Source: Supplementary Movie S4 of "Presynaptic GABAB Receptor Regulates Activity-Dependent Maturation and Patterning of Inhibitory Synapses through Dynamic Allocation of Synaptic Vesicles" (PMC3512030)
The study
The authors film axons of inhibitory (GABAergic) basket interneurons in cultured slices of mouse cortex while synapses are forming, and test what GABA signalling and actin do to the clusters of synaptic vesicles along these axons.

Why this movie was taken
It is one of a set with altered actin regulation, to be compared with control neurons filmed in another movie. Parvalbumin (PV) neurons in slices from PV-ires-Cre mice were transfected at equivalent postnatal day 15 with synaptophysin-GFP (syn-GFP), which labels synaptic vesicle pools, and cofilin(S3D)-mCherry, a phospho-mimic form of the actin-severing protein cofilin, used to favour actin polymerization. Imaging was by two-photon microscopy at day 19. Only the syn-GFP signal is shown, white on black, in a single panel; bright spots are syn-GFP puncta. Each frame is a maximum projection of a Z-stack, one per minute, with a printed clock from 0 to 59 min. There is no scale bar.

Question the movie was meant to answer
How do syn-GFP puncta behave over about an hour in axons expressing cofilin(S3D)?

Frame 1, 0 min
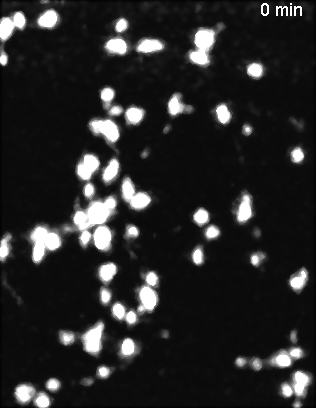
These are axons of PV basket interneurons, inhibitory cells that normally wrap the cell bodies and proximal dendrites of cortical pyramidal neurons with GABA-releasing boutons. Synaptophysin-GFP rides in the synaptic vesicle membrane, so each punctum reports a vesicle pool, either a bouton or a smaller group of vesicles along the axon. While synapses form, such pools can assemble, split, merge, travel or disperse, and only some become lasting boutons. Actin filaments probably influence this by holding vesicles together and shaping the bouton. Cofilin normally severs filaments and speeds their turnover. The S3D form mimics its phosphorylated, inactive state and is meant to shift the balance toward polymerized actin, so the hour of filming asks whether vesicle pools then stay put or keep remodelling.

At the start, the axons already hold many large, bright pools, several touching in clumps, alongside fewer small, dim ones that could be nascent or mobile. Short chains of puncta curve around dark spaces, perhaps unlabelled cell bodies, though no target is marked. Only faint threads of axon show between boutons, so most vesicle protein is concentrated in clusters. Saturation hides differences among the brightest pools, and touching puncta may lie at different depths. One frame cannot show whether any pool is stable.

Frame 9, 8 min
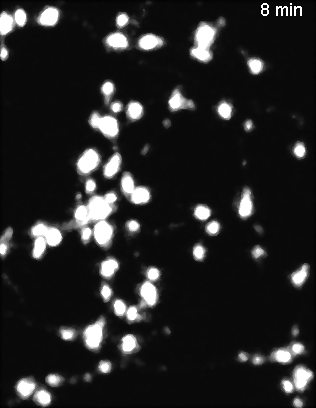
The axons are keeping their large vesicle pools in place: the big synaptophysin-GFP puncta at 0 min are still there at 8 min, with the same neighbours. Their small common shift is the slice drifting, not vesicle transport. Such pools are probably held by release-site scaffolds, synapsin-linked vesicle clustering and perhaps actin, though saturation would hide modest gain or loss.

One pool is starting to change. At the bottom of the curved chain, a rounded pool gains dim material on its outer side from about 4 min, and the signal there is up by about half at 8 min. Vesicles are probably collecting at its edge, or spilling out of its core.

Otherwise the remodelling is in dim material. Above the elongated pool, a tiny spot appears at different positions in different minutes, either one moving packet or several passing. Near the lower-left boutons, a dim pair draws into one compact spot by 3–4 min, stretches, then separates again by 8 min. Other dim puncta, such as the two bordering the large dark space, barely move, so small size alone does not mean mobile. Without controls, this stability cannot be credited to cofilin(S3D).

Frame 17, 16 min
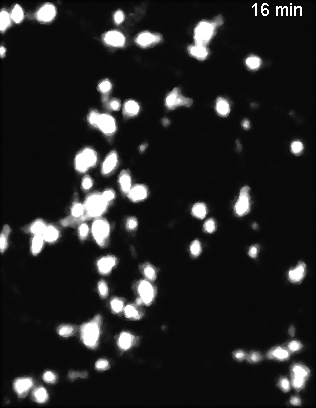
The axons are holding their vesicle pools in place while one of them grows a lobe. At the bottom of the curved chain, the synaptophysin-GFP material on the pool's outer side keeps brightening, about 30% more from 8 to 16 min, and has become a lobe joined to the core. Its steady gain suggests vesicles being captured faster than they leave, although spread from the saturated core could look the same. The side lobe of the three-lobed pool above the large dark space also brightens, up to 15 min, so vesicles can gather at the edge of a pool that does not move.

Between the left three-pool clump and the central cluster, dim material is rearranged from minute to minute, from a streak into small lumps and back. Faint spots also come and go on the thin stretch leading to the chain and above the elongated pool. Packets are probably moving between boutons, though one-minute sampling cannot show direction or exchange.

The dim pair near the lower-left boutons alternates between separate spots and a joined form, so this small, loosely held pool splits and rejoins reversibly. Cofilin(S3D) has not frozen vesicle movement, but only controls can show whether it slows it.

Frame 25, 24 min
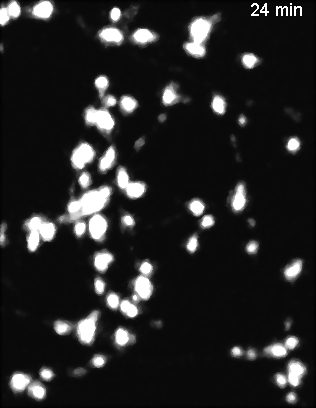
The axons keep their bouton-sized pools anchored, and the pool at the bottom of the curved chain is now clearly two-lobed. Its synaptophysin-GFP lobe gains about another 20% from 16 to 24 min and has become nearly as bright as the core, so saturation now hides part of the gain. Vesicles have gathered there without a break for about twenty minutes, which looks more like sustained capture than a flicker.

The three-lobed pool above the large dark space does the opposite: its side lobe dims by about 40% between 16 and 24 min and looks more separate. Neighbouring pools thus gain and lose edge material independently. The small spot beside the chain's biggest pool stands out at some minutes and merges at others, as it already did at 6 min, so it is probably not a passing packet.

The loose pool near the lower-left boutons is dimmer from 17 to 22 min, then recovers, so it probably exchanges vesicles with the axon around it, although a depth change could contribute. Above the elongated pool, faint spots now recur at two fixed sites, perhaps places where packets pause. Actin may help retain the large pools, but this movie cannot isolate cofilin(S3D)'s effect.

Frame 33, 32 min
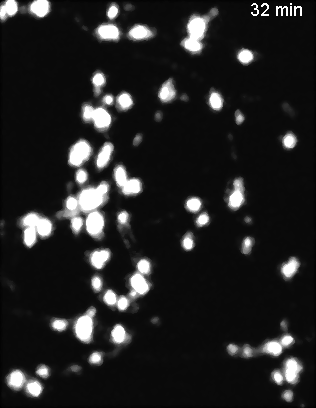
One vesicle pool in the curved chain suddenly loses the whole lobe it had been building, the first abrupt change in the field. At the bottom of the chain the synaptophysin-GFP lobe brightens until 28–29 min, then is gone at 30 min, leaving the rounded core and faint material beside it. About two thirds of the signal at that edge disappears within one minute, returning it to roughly its 0 min level. The core and neighbouring pools stay, so a general focus shift is unlikely. A build-up of some 25 minutes followed by loss in one minute suggests the vesicles left together, as a packet released from the pool, rather than leaking away. Their destination is not visible; saturation would hide arrival in a bright pool, and a movement of that lobe alone in depth is not excluded.

The thin stretch leading to this chain carries changing faint spots from 27 min, then a more continuous trail by 32 min. This fits ongoing traffic, though nothing links it to the loss. The small spot beside the chain's biggest pool merges and reappears in place.

Other large pools remain anchored, so under cofilin(S3D) large-scale remodelling here is uncommon but not abolished.

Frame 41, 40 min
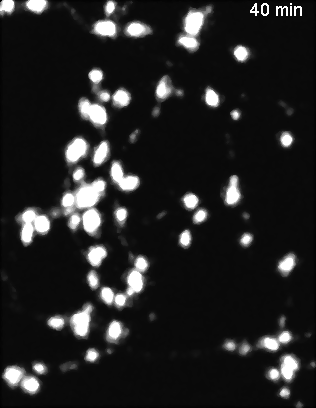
The axons still hold every bouton-sized vesicle pool present at 32 min, and the pool at the bottom of the curved chain has not regained its lost lobe. Its core stays rounded, but dim synaptophysin-GFP material beside it increases slightly from about 37 min, perhaps the first vesicles to be caught there again.

The clearest traffic is on the stretch between the chain and the middle trio of boutons. Dim material that had sat there had nearly gone by 31–32 min; at 33 min a patch appears farther from the trio, and by 34–35 min one lies nearer, where the earlier material had been. It then stays, alternately compact and stretched. If this is one packet, it moved and was caught at a site that had held vesicles before. Transport packets use microtubules, whereas recycling vesicles can move in short bouts driven by growing actin filaments (PMC7578807); this movie cannot say which applies.

Elsewhere, the trail into the chain thins by 40 min, the streak beside the central cluster breaks into lumps, and a dim pool beside the three-lobed one brightens from 36 min. Vesicle supply stays intermittent while the main pools persist; cofilin(S3D)'s contribution remains untested here.

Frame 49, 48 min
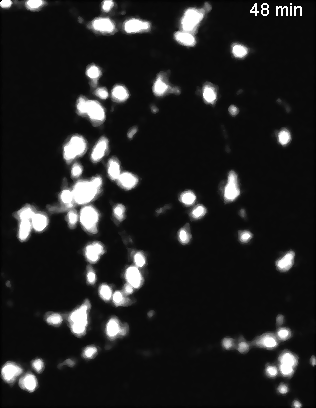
The axons keep all their bouton-sized vesicle pools for another eight minutes, and the chain pool that lost a lobe is slowly collecting vesicles at the same edge again. The dim synaptophysin-GFP material there grows by about a third from 40 to 48 min and forms a faint tail, still far from the former bright lobe. The stable core has apparently kept its capacity to gather vesicles on that side.

The thin stretch leading into the chain carries a burst of vesicle material. Faint spots at 41 min give way to a brighter patch next to the first bouton at 43 min, then to changing streaks and lumps that are dimmer by 48 min. Several packets probably passed or paused here, but the bouton shows no visible growth, and saturation could hide a small delivery.

The packet near the middle trio stays where it stopped, alternating between compact and stretched forms. That favours a loosely held pool over a vesicle cluster in steady transit, but it has not matured into a bouton. The dim pool beside the three-lobed one is brightest at 41–42 min, then falls to about half by 46–48 min. Under cofilin(S3D), small pools remain fluid while large ones mostly hold.

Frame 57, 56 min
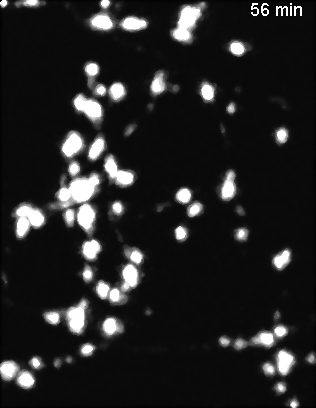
The axons still keep all their bouton-sized vesicle pools, and vesicle material is now gathering beside the first bouton of the curved chain, where the traffic of recent minutes arrives. A dim synaptophysin-GFP cap appears on that bouton at 49 min, becomes a side lobe by about 51 min and is still there at 56 min, while the thin stretch leading to it carries only faint, shifting spots. Arriving packets have probably been caught at the bouton's edge, by actin or by its vesicle cluster, although the bouton's own vesicles spilling outward would look similar. A fainter cap was present around 34 min and went, so this is not yet growth.

The chain's bottom pool keeps its dim tail but gains no more, so refilling has stalled. The dim pool beside the three-lobed one has faded to about half of what it held for most of the movie, while faint spots pass along the axon next to it; small pools can apparently drain within minutes.

The packet near the middle trio stretches back along its axon at 53 min, fades and compacts again, and the lower-left pair is separate once more. The side lobe of the three-lobed pool remains dim and has not recovered its brightness of the first quarter-hour.

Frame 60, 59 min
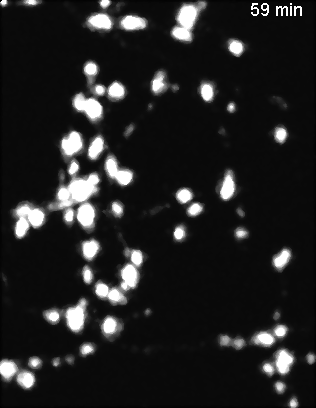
The axons end the hour with every bouton-sized vesicle pool from 56 min still anchored, and only edge and loosely held material rearranging. At the bottom of the curved chain, the synaptophysin-GFP tail brightens into an extension at 57–59 min. Since the abrupt loss half an hour ago, this edge has regained almost half of the signal it lost, so the pool probably captures vesicles there repeatedly. On the first bouton of the chain, the side lobe is distinct at 58 min but dimmer at 59 min; one minute cannot show whether those vesicles are leaving, and a faint trail still leads to it.

The packet near the middle trio shrinks to a spot, then spreads into a long streak, again without maturing.

Over the hour, large pools stay put, with one that built a lobe over about 25 minutes, lost it within a minute and partly rebuilt it, while small ones move, split, rejoin and fade. This fits vesicle pools stabilized by polymerized actin, but mature boutons might behave the same way without cofilin(S3D), so the comparison with control axons must decide.

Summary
PV basket axons store synaptic vesicles in pools that synaptophysin-GFP reports. Bouton-sized pools are probably held by scaffolds, synapsin-linked clustering and actin, while small packets move between them. Transport packets use microtubules, but recycling vesicles can travel in bouts driven by growing actin filaments (PMC7578807). Through 59 min, every bouton-sized pool that stayed in view kept its place among its neighbours; a few left the field as the slice drifted.

The largest event was at one pool's edge. The curved chain's bottom pool gained a lobe steadily from about 4 min, its edge signal rising at least 2.7-fold by 28–29 min. The lobe vanished between 29 and 30 min, then the edge slowly regained almost half of the loss by 59 min. The three-lobed pool's side lobe brightened until 15 min, dimmed by 24 min and did not recover.

Small pools were more fluid. The lower-left pair split and rejoined repeatedly. Near the middle trio, a site holding dim material emptied by 31–32 min and refilled at 33–35 min without maturing. A dim pool beside the three-lobed one faded by about half after 42 min. A lobe formed beside the first chain bouton from 49 min and was dimmer in the last minute.

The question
In this cofilin(S3D)-expressing field, large syn-GFP puncta persist in place for an hour, with no complete loss of a bouton-sized pool. Their edges gain and lose vesicles, once abruptly, and small puncta move, split, merge and fade. Comparing 0, 29, 30 and 59 min shows the persistence and the main loss; 33–35 and 49–59 min show traffic.

The movie answers the question clearly for large puncta but only partly for small ones, because one-minute sampling loses their identity and saturation hides exchange. In the control film (Movie S2), most large puncta also persist, but dim ones fluctuate more: nearly all change over 1.5-fold in 50 min, against a little over half here. That direction fits stabilization, yet this is one field each, with far more saturated pixels and fewer dim puncta here. It cannot show that cofilin(S3D) causes the stability; turnover must be measured across many axons.

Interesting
The chain's bottom pool fills slowly and empties within a minute, suggesting release of a whole packet rather than leakage. I am sure of the time course at that edge, less sure of the mechanism, since the lobe alone could move in depth and no destination is visible. The pool above the lower-left boutons' right-hand side also shows a side lobe, but only in flickers of a minute or two, as at 27, 35–36 and 48 min. A stable core may have a fluid rim; unsaturated, faster imaging with photobleaching of core and rim would test this.

Some small pools stay in place while changing shape, and packets stop repeatedly at the same sites, near the middle trio and above the elongated pool. These may mark places that trap vesicles before a release site matures. Confidence is low to moderate; co-imaging an active-zone protein and gephyrin, over hours, would test it.

Faint material recurs on the same stretches, including between the left clump and central cluster. Neighbouring boutons may share vesicles through it. Recurrence is clear, exchange is a guess; photoactivating one bouton would test it, with microtubule or actin drugs separating the two kinds of transport.

